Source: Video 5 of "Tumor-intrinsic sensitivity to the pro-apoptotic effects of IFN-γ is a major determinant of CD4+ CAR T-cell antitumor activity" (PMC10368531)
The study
The authors treat mice bearing B-cell tumors with anti-CD19 CD4+ CAR T cells (CAR4), film the bone marrow of living mice by two-photon microscopy, and test how tumor cells die during therapy.

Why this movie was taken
The host mouse is Prf1−/−, so its own cytotoxic cells lack perforin; the transferred CAR4 T cells are wild type. The mouse was sublethally irradiated, given pro-B tumor cells, treated with CAR4 T cells 6 d later and filmed 2 d after that. CAR4 T cells express GFP (green). Tumor cells carry a FRET caspase 3 reporter: live cells appear white, apoptotic cells (FRET loss) blue. Single panel, maximum projection of a 30–40 µm thick volume, one frame per minute, 59 min; printed clock in h:min. Scale bar 30 µm. Circles and running counts are the authors' scoring: white for a death after CAR4 contact (direct), red for one without visible contact (indirect).

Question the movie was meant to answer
When host cells lack perforin, do tumor cells become apoptotic, and are CAR4 T cells touching them when they do?

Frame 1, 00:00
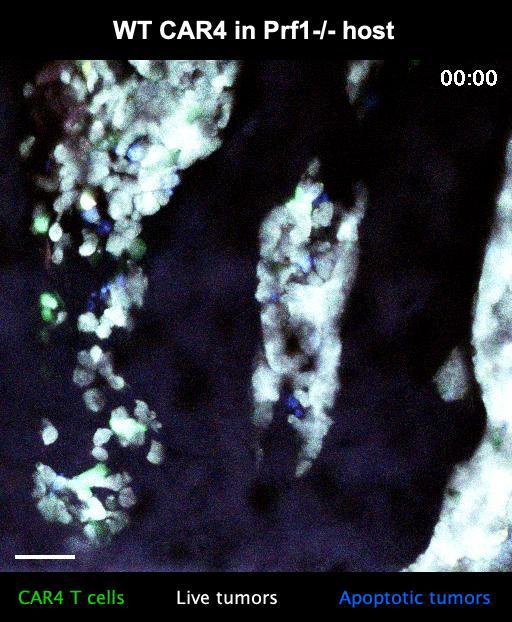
Pro-B tumor cells have colonised the marrow of this irradiated mouse, packing cavities separated by dark regions that are probably bone. CAR4 T cells recognise CD19 on these cells. On contact they can form a synapse and deliver perforin and granzymes, and they can also secrete cytokines such as IFN-γ that act beyond the touched cell. The tumor reporter loses FRET when caspase 3 cuts its linker, so it marks commitment to apoptosis whatever the trigger. Here the CAR4 cells keep perforin while host killers, such as NK and CD8 T cells, lack it. Contact-linked deaths could therefore persist, while contact-free deaths should become rare if they depend on host perforin; if they persist, cytokines or death receptors become likelier causes.

Two days into therapy, the tumor is still mostly alive and far outnumbers the CAR4 cells, which lie mainly among loosely scattered tumor cells in one cavity; that thinning may reflect earlier killing or patchy growth. Several tumor cells have already lost FRET, some broken into small fragments typical of late apoptosis. Some have no CAR4 cell beside them, but their deaths began before filming, so a killer could have left. Apparent contacts may also be cells overlapping in depth.

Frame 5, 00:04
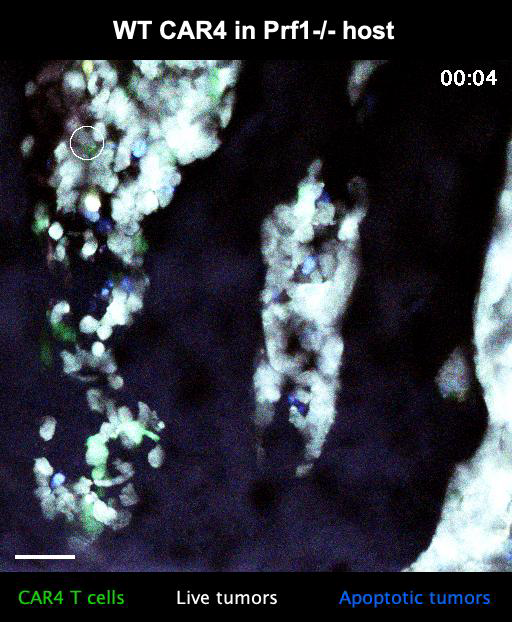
The CAR4 cells are searching actively, moving from tumor cell to tumor cell rather than parking on one target. In the lower loose cluster, one CAR4 cell crawls about 10 µm in four minutes along a chain of tumor cells, while a neighbour pushes out a thin process. Another, at the cavity edge, shifts along beside a live tumor cell. Actin-driven crawling like this lets a few T cells sample many CD19-bearing targets, though touching alone does not kill: most contacted cells keep FRET.

The authors' first white circle marks a CAR4–tumor contact within the dense cavity. That tumor cell still has FRET, so any perforin–granzyme delivery has not yet produced detectable caspase 3 activity.

In the lower cluster, an already dying tumor cell becomes rounder and its FRET loss clearer, consistent with apoptosis progressing. Nearby live tumor cells also change shape and stretch within minutes, so they too may make and break contacts.

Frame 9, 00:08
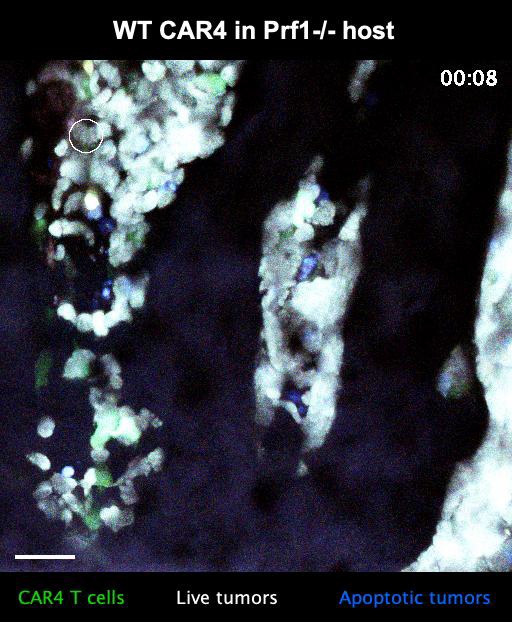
The CAR4 cells keep changing partners instead of settling on one tumor cell. At the edge of the loose cavity, one leaves a live tumor cell, stretches across the gap and, trailing a thin tail, reaches a tumor cell in the next group. It covers nearly 20 µm in four minutes, and the new partner keeps FRET. In the lower cluster, a neighbouring CAR4 cell pulls in its thin process within two minutes and rounds up against tumor cells, so the process was a brief probe or a tail, not a lasting attachment. Another CAR4 cell becomes visible in the central cavity, probably having moved up from between tumor cells.

In the circled pair, CAR4 signal fades while the tumor cell keeps FRET. The T cell may have left or changed depth; if it delivered a hit, caspase 3 activation lags contact.

Elsewhere, apoptosis advances: the dying cell in the lower cluster shrinks, FRET loss becomes clearer in a central-cavity cell, and it also becomes clearer at the dense cavity's edge, where the trigger is unresolved.

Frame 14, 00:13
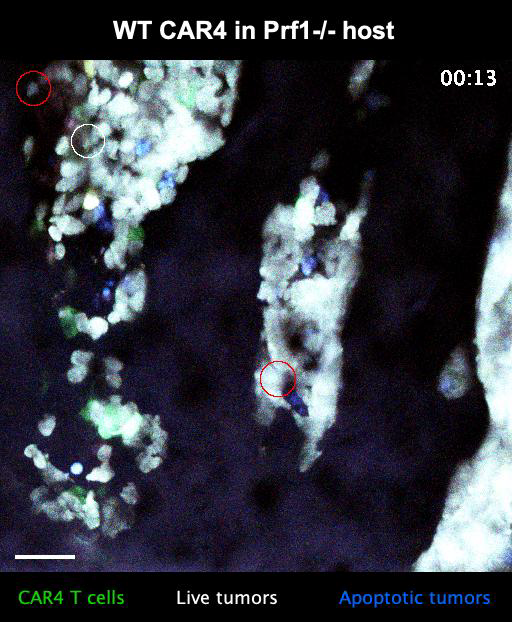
The authors now mark two tumor cells as having no visible CAR4 contact: one in the lower central cavity beside an already apoptotic cell, and an isolated one at the edge of the dense cavity. Neither has clearly lost FRET yet. If they die, host perforin cannot be the cause. Diffusing cytokines such as IFN-γ, host death ligands, or an earlier CAR4 hit would remain possible.

Meanwhile CAR4 cells keep moving between targets. One slips from behind a tumor group in the loose cavity, elongates and travels nearly 20 µm in five minutes to a tumor–CAR4 cluster. Another appears at the end of a curved row of tumor cells and moves along it; the cells it touches keep FRET, so these brief contacts have not triggered detectable caspase 3 activity.

Inside the dense cavity, an unmarked FRET-low tumor cell is clear again at 00:12. A FRET-low cell was already there at 00:00 and was masked around 00:09–00:10 as live neighbours shifted over it, so this is probably the same old death coming back into view and not a new one. The cell marked for direct contact still retains FRET. In the lower cluster the dying cell persists as a compact sphere, so it has not yet been cleared.

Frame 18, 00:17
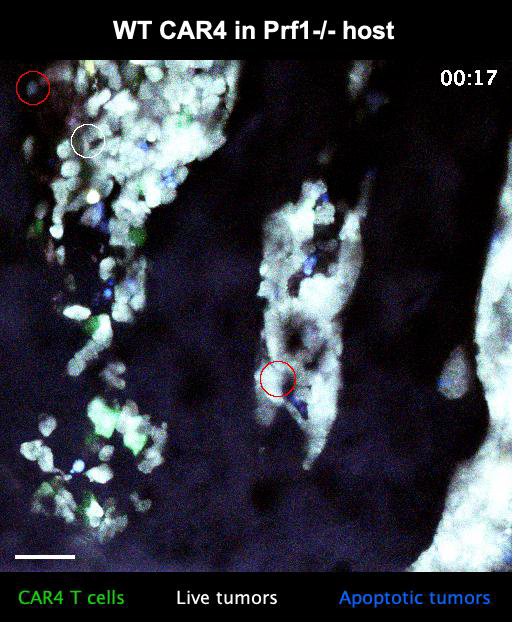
The CAR4 cells show two kinds of encounter here, and neither has yet produced clear new caspase 3 activity. At the bottom of the loose cavity, one CAR4 cell crawls roughly 10 µm in four minutes beneath a row of tumor cells. It ends up wedged between two that stretch and reposition, one extending away from the row. The tumor cells may be pushed or may be moving themselves, and both keep FRET. Higher up, another CAR4 cell stays against its tumor neighbours throughout, so the rapid partner changes described earlier do not apply to every cell. In the large CAR4–tumor cluster, the cells separate into two groups, both still containing live tumor cells.

In the lower cluster, the dying sphere now has small FRET-low fragments beside it, consistent with apoptotic bodies being shed. The FRET-low cell inside the dense cavity looks smaller, through shrinkage or a change in depth.

None of the three circled cells clearly loses FRET; the isolated one may be starting to.

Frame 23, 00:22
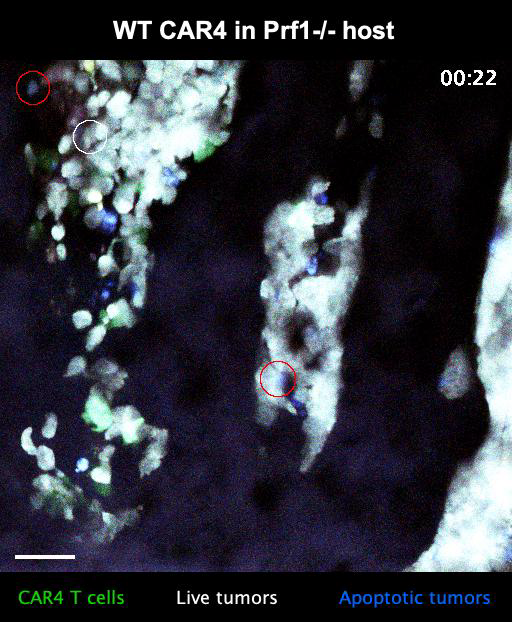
Caspase 3 activity is now appearing in the tumor cell marked indirect in the central cavity: FRET loss emerges late in the interval and is evident at 00:22, with no CAR4 cell visible against it. Because the host lacks perforin, this death cannot come from a host perforin hit. A diffusing cytokine, a death-receptor signal or an earlier CAR4 hit remains possible. The isolated marked cell is also turning FRET-low, gradually, with no CAR4 cell anywhere near it, whereas the direct-contact cell still keeps FRET.

At the top of the loose cavity, two unmarked tumor cells that were already FRET-low at 00:00 slide over each other and over a live neighbour, exposing a brighter FRET-low body by 00:22. This is rearrangement of old corpses, so it should not be counted as a new death. A cell in the curved row loses FRET more clearly.

The CAR4 cells keep patrolling. One crosses about 20 µm of dense tumor to reach the cavity edge. Another stretches from a small tumor group to the end of the curved row, and its partners stay FRET-positive.

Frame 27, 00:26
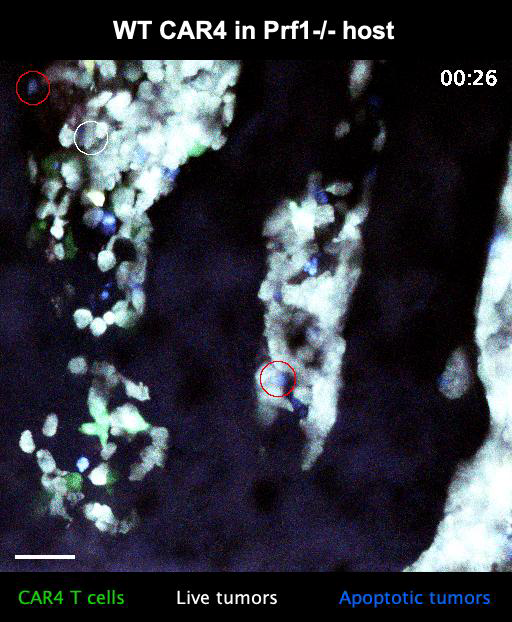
A CAR4 cell in the lower loose cavity is remodelling its actin to probe several surfaces at once. Broad and compact against the tumor at 00:22, it becomes a branched cell with several arms by 00:25, while the CAR4 cell beside it sharpens into a point. None of their partners clearly loses FRET, so this looks like probing or crawling rather than a completed kill. Another CAR4 cell emerges from a tumor group at 00:24 and rounds up near the dying sphere. It arrives long after that cell lost FRET, so this meeting cannot explain the death.

Tumor cells move too: one elongates about 10 µm away from its group without an obvious CAR4 cell pulling it, which suggests its own motility.

The direct-contact site now shows caspase 3 activity: FRET loss begins on one side at about 00:23 and is clear by 00:26. That is roughly 20 minutes after CAR4 signal was first seen there, and no CAR4 cell is visible against it now. The lag fits a perforin–granzyme hit; delays of under 5 to about 25 minutes are reported for leukocyte targets (PMC8410835). Crowding leaves some doubt that the same cell was followed.

In the central cavity, the cell marked indirect holds its FRET loss with still no visible CAR4 partner, supporting genuine caspase 3 activation. The isolated marked cell keeps losing FRET slowly.

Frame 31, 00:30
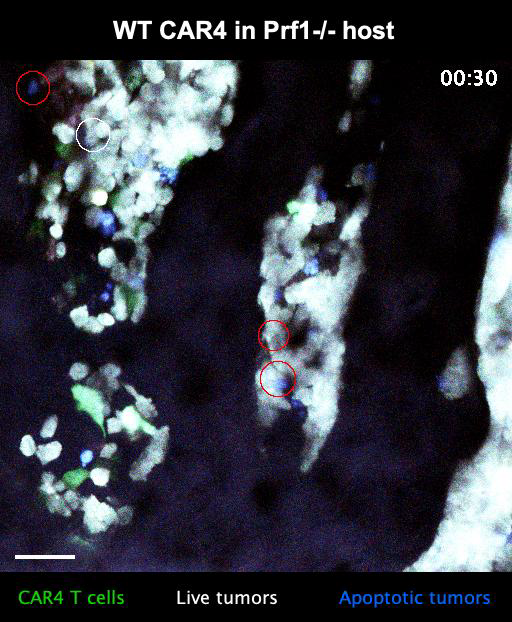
The isolated tumor cell at the dense cavity's edge is now converting decisively: its reporter ratio rises about 1.5-fold between 00:26 and 00:30, after a slow drift, and no CAR4 cell lies within roughly 30 µm. Standing alone in open space, it has no overlapping neighbour to mimic the change, so this is true caspase 3 activation without current contact. The abrupt rise after a slow start resembles the switch-like activation of executioner caspases.

A CAR4 cell in the lower loose cluster switches from probing to directed crawling. It keeps its several arms until 00:27, then by 00:28 draws them into one elongated body trailing a thin tail, and has moved roughly 10 µm toward the tumor cells above, consistent with actin polarising into one front. Those partners keep FRET.

Another CAR4 cell emerges as a thin process at the top of the central cavity at 00:28, then rounds up against tumor cells. A third spreads along the curved row, beside a cell that had already lost FRET. A fourth slides along the dense cavity's edge to an already FRET-low cell that is becoming lumpy, probably blebbing or fragmenting. Neither contact can be credited with those deaths, since FRET loss came first.

The authors mark a second central-cavity tumor cell as indirect; it still has FRET and no visible CAR4 partner. The direct-contact cell stays FRET-low on one side.

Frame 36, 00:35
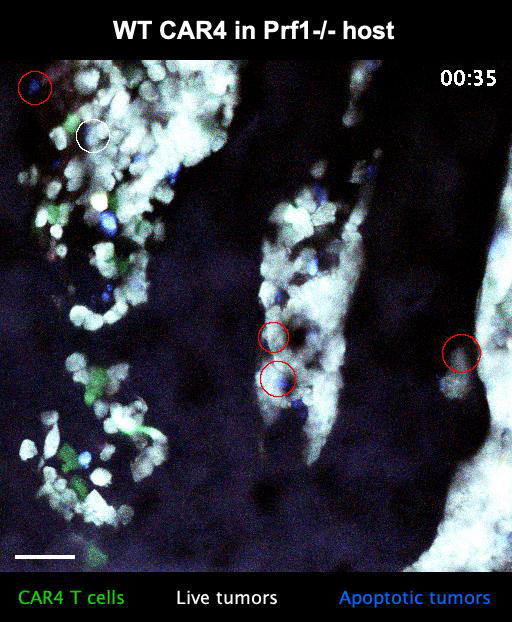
The CAR4 cells keep trading partners, and no newly contacted tumor cell clearly loses FRET. In the lower loose cavity, the polarised CAR4 cell withdraws its tail by about 00:32, rounds up and wedges among the tumor cells above it. A neighbour stretches into a thin arc along the next group. Beside the dying sphere, what looked like one CAR4 cell resolves into two by 00:33, more likely overlapping cells separating than a division. Another leaves the curved row, travelling roughly 15 µm to a FRET-positive cell.

A CAR4 cell also moves up beside the direct-contact cell, whose FRET loss on one side is holding steady. That loss began at about 00:23, before this arrival, so an earlier encounter is the likelier trigger.

The isolated tumor cell finishes its conversion: its reporter ratio reaches about four times the starting value by 00:35 and levels off, consistent with most of the reporter having been cleaved.

The authors mark a third kind of setting as indirect: a tumor cell in a small isolated group near the large tumor mass, with no CAR4 cell nearby. It keeps FRET, although its neighbour is partly FRET-low. The second central-cavity marked cell also keeps FRET.

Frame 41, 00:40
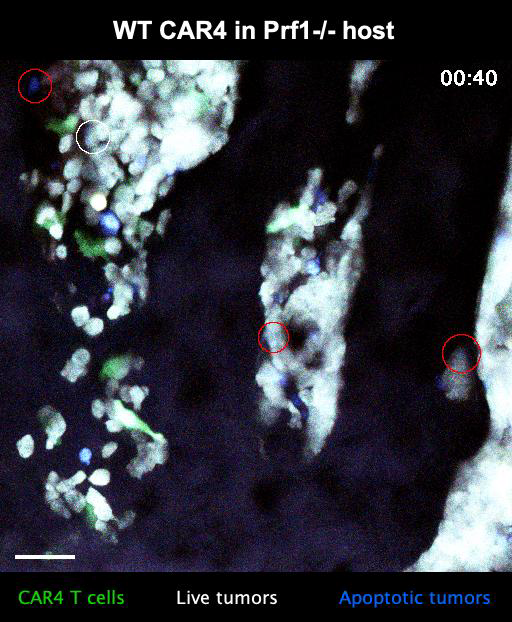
Contact and caspase 3 activation still look uncoupled. In the central cavity, the second cell marked indirect gains a FRET-low edge at about 00:38 that persists, with no CAR4 cell visible beside it. This is probably early caspase 3 activity, though an overlapping fragment is possible. The first marked cell stays FRET-low after its circle disappears, and the marked cell in the isolated group keeps FRET.

CAR4 cells, meanwhile, continue to change partners without a clear new kill. One squeezes around a tumor cell below a long-apoptotic cell and spreads into open space, travelling nearly 20 µm in five minutes. Another withdraws from a tumor pair toward the cell on its other side. The arc-shaped one shortens by 00:37, then extends a straight process to the same neighbouring group by 00:39, consistent with renewed probing. Both CAR4 cells beside the dying sphere leave, while the sphere remains uncleared.

The CAR4 cell near the direct-contact cell stretches away from it; that target's partial FRET loss has not clearly advanced. The curved row also splits, showing that tumor cells adhere loosely here.

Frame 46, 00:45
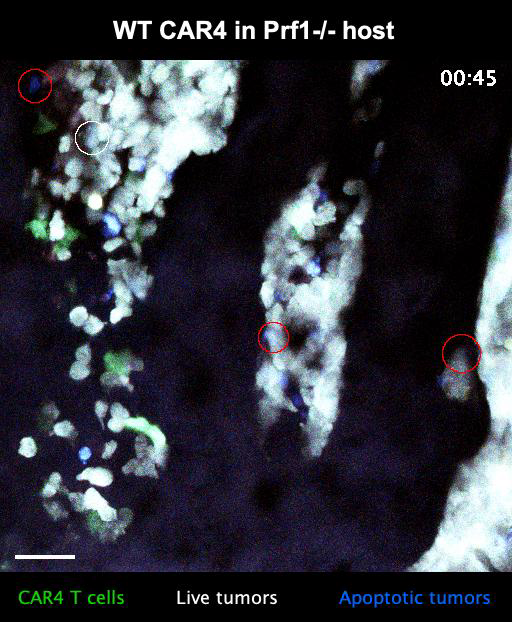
The CAR4 cells are converging on shared targets, yet shared contact still does not visibly trigger caspase 3. The one below the long-apoptotic cell sends a broad extension toward a second CAR4 cell by 00:42, then follows it about 10 µm, so the two flank a tumor cell that keeps its FRET at 00:45. Any cytotoxic hit there is either absent or too recent for the reporter.

The arc-shaped CAR4 cell shortens at 00:42 and re-extends into a curve by 00:45 on the same tumor group: repeated shape change with little net travel, so some cells do linger. In the central cavity, a spread CAR4 cell sinks out of view among FRET-positive tumor cells.

Beside the direct-contact target, the departing CAR4 cell moves roughly 10 µm away while the target stays FRET-low on one side, so its death does not need continued contact. The second central-cavity marked cell keeps its FRET-low edge with no CAR4 partner, favouring real caspase 3 activity over a passing fragment.

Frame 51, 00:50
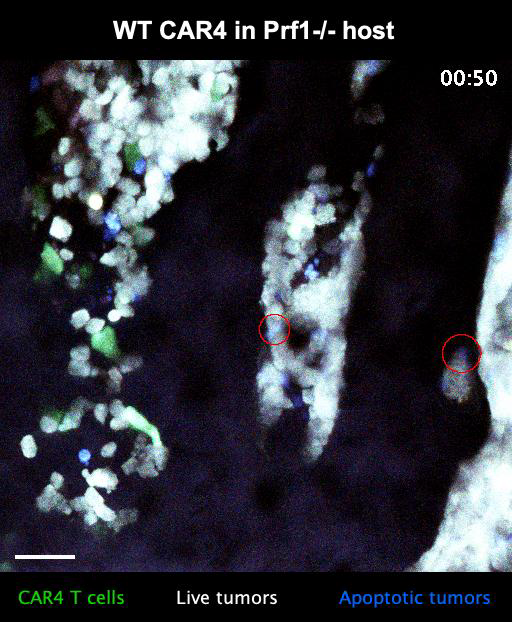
A CAR4 cell now meets an unmarked FRET-low tumor cell at the dense cavity's lower edge, but the death probably started first. FRET loss had already been partial at that spot for about 20 minutes when the CAR4 cell came against it at about 00:46. The FRET-low signal then becomes much stronger between 00:46 and 00:50, with the CAR4 cell alongside. Either apoptosis is advancing, perhaps helped by a fresh hit, or live cells lying over it are moving away. Contact-free death remains the better documented pattern.

Other contacts end harmlessly. The shared target flanked at 00:45 is released by 00:48 with FRET intact, weakening the case for a recent hit. Lower down, a CAR4 cell pushes out a lobe at 00:48 and pulls its body roughly 10 µm after it, reaching another FRET-positive tumor pair by 00:50.

In the isolated group, the marked cell starts to look FRET-low at 00:49–00:50 with no CAR4 cell nearby, tentatively early caspase 3 activity. The second central-cavity marked cell stays FRET-low, the signal now lying over its body as well as its edge. Earlier FRET-low cells in the loose and central cavities resolve into small bodies, consistent with late apoptotic fragmentation.

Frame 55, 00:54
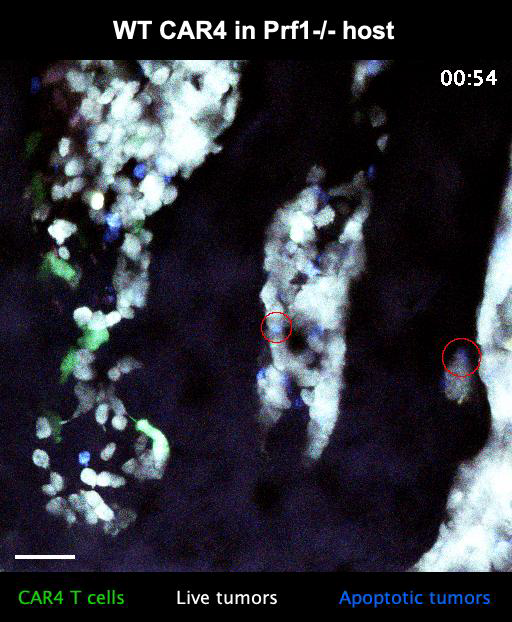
The CAR4 cells regroup on shared tumor targets, while caspase 3 activity persists or appears where none are visible. In the lower loose cavity, CAR4 signal on the tumor row resolves by 00:52 into two cells. One travels about 20 µm in roughly three minutes and flanks a tumor pair with the CAR4 cell above it; both tumor cells keep FRET. The arc-shaped CAR4 cell finally detaches at one end, contracting at 00:54 toward its other partners and leaving a thin thread to the old ones, probably a membrane tether or retraction fibre. A live tumor cell likewise draws out a long thin process ending near the other CAR4 cell, suggesting adhesion under tension.

At the dense cavity's edge, the CAR4 cell leaves view beside the FRET-low cell by about 00:52, after some six minutes of contact. The tumor cell's FRET signal stops falling at about the same time, so its reporter may be fully cleaved or the cell fully exposed. Low in the central cavity, an unmarked edge cell becomes clearly FRET-low without a visible CAR4 partner. The second central-cavity marked cell keeps a FRET-low patch, and the marked cell in the isolated group stays FRET-low, strengthening the caspase 3 reading for both.

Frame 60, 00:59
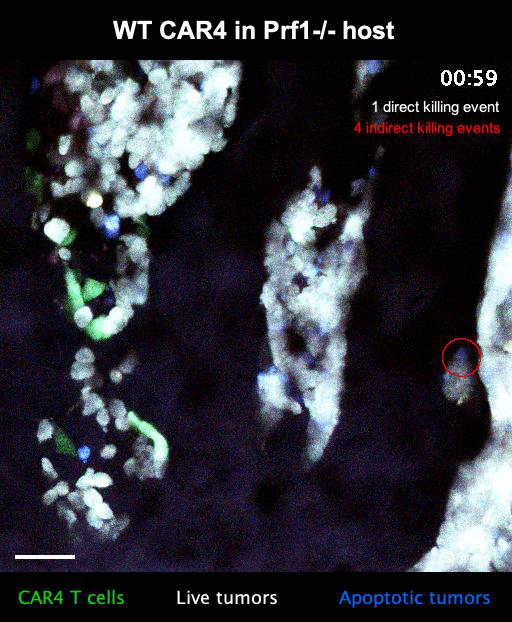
The tumor keeps undergoing contact-free apoptosis in a host without perforin: the authors score four indirect deaths and one direct. Host perforin is therefore not required for these deaths. IFN-γ, death receptors or earlier CAR4 hits remain candidates that this movie cannot separate, and five events in one field are too few for a rate. The marked cell in the isolated group stays FRET-low. The second central-cavity cell keeps a FRET-low patch until about 00:57 and shows only traces by 00:59. The edge cell low in the central cavity stays strongly FRET-low but was not scored, so the authors' count is a minimum for apoptosis in this field.

The CAR4 cells still patrol fast. One climbs roughly 35 µm in five minutes past the tumor row, while another separates from a tumor-associated CAR4 cell and moves down, so three gather around the row and an already FRET-low body. The row keeps its FRET.

The arc-shaped cell re-extends by 00:56 and again bridges both tumor groups, so its earlier detachment was only a temporary retraction. The live tumor cell's thin process disappears, consistent with a tether retracting or breaking. The dying sphere remains uncleared.

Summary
CAR4 T cells recognise CD19 on pro-B tumor cells in the marrow. They can kill on contact with perforin and granzymes or act at a distance through cytokines. Tumor cells lose reporter FRET once caspase 3 is active. Throughout, a few CAR4 cells patrolled a large, mostly live tumor, concentrated in the loosely packed cavity. They crawled, branched and changed partners within minutes, sometimes covering 20–35 µm in three to five minutes, and most contacted cells kept FRET.

Caspase 3 activity appeared mainly elsewhere. An isolated tumor cell drifted slowly from about 00:09, converted steeply between 00:26 and 00:32 and levelled off by 00:35, its reporter ratio up about fourfold. A central-cavity cell became FRET-low at about 00:22. A second gained a FRET-low edge near 00:38, and a cell in an isolated group turned FRET-low from about 00:50. The cell marked for contact had CAR4 signal from 00:01 and became FRET-low on one side from about 00:23, holding from 00:27. By 00:59 the authors counted four indirect deaths and one direct, and most of the tumor remained alive.

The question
Answered for this field, though not for mechanism. Tumor cells do become apoptotic in a perforin-deficient host, mostly without visible CAR4 contact. The clearest case is the isolated cell: it has no overlapping neighbour, no CAR4 cell lay within about 30 µm as it converted (00:22–00:30), and the nearest at 00:35 was still about 20 µm away. The first central-cavity cell (00:13 to 00:30) agrees, in a crowded setting. The group cell (00:45 to 00:59) is dim, and the second central-cavity cell is weaker, as its FRET-low signal is partial and nearly gone at 00:59. The direct event is plausible: its lag of about 20 minutes from first contact fits reported delays of under 5 to about 25 minutes for leukocyte targets (PMC8410835), but crowding makes the cell's identity uncertain.

Host perforin is therefore dispensable for these deaths. In sister movies the authors count 3 direct and 6 indirect deaths with wild-type CAR4 in wild-type hosts (74 min), 3 and 1 with IFN-γ−/− CAR4, and 1 and 9 with Prf1−/− CAR4 (59 min each). Indirect death thus persists when either the host or the CAR4 cells lack perforin, and is rarest when CAR4 cells lack IFN-γ, which favours CAR4 IFN-γ over earlier perforin hits. These are single fields of very different tumor density, so rates cannot be compared, and hidden contacts and background death remain possible without untreated tumor.

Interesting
First, the isolated cell showed a slow drift for about 15 minutes and then a steep conversion over about six. Caspase 3 may build up slowly under a cytokine or death-receptor signal before a switch-like activation, whereas a granzyme hit might begin more abruptly. The time course is measured in one cell; the interpretation is a guess. Compare reporter time courses of direct and indirect deaths over many cells, with and without tumor IFN-γ receptor or Fas.

Second, the dying sphere in the lower loose cluster was FRET-low at 00:00, rounded up within about five minutes and remained visible to 00:59. Corpse clearance may be slow here, perhaps because irradiation depleted phagocytes. Persistence is clear, but the cause is a guess. It also means that many FRET-low cells in view are old, and some seem newly dead only when neighbours move off them, so single frames overstate ongoing killing. Label macrophages and measure corpse lifetime with and without irradiation.

Third, one CAR4 cell stayed arc-shaped on the same tumor groups from about 00:35 to 00:59, apart from a brief retraction, while others moved on quickly, and its partners kept FRET. It may be adhering, or signalling and secreting cytokine without killing. The lingering is fairly certain, its function unknown. Image calcium or an IFN-γ reporter in CAR4 cells, and compare tumor lacking CD19.

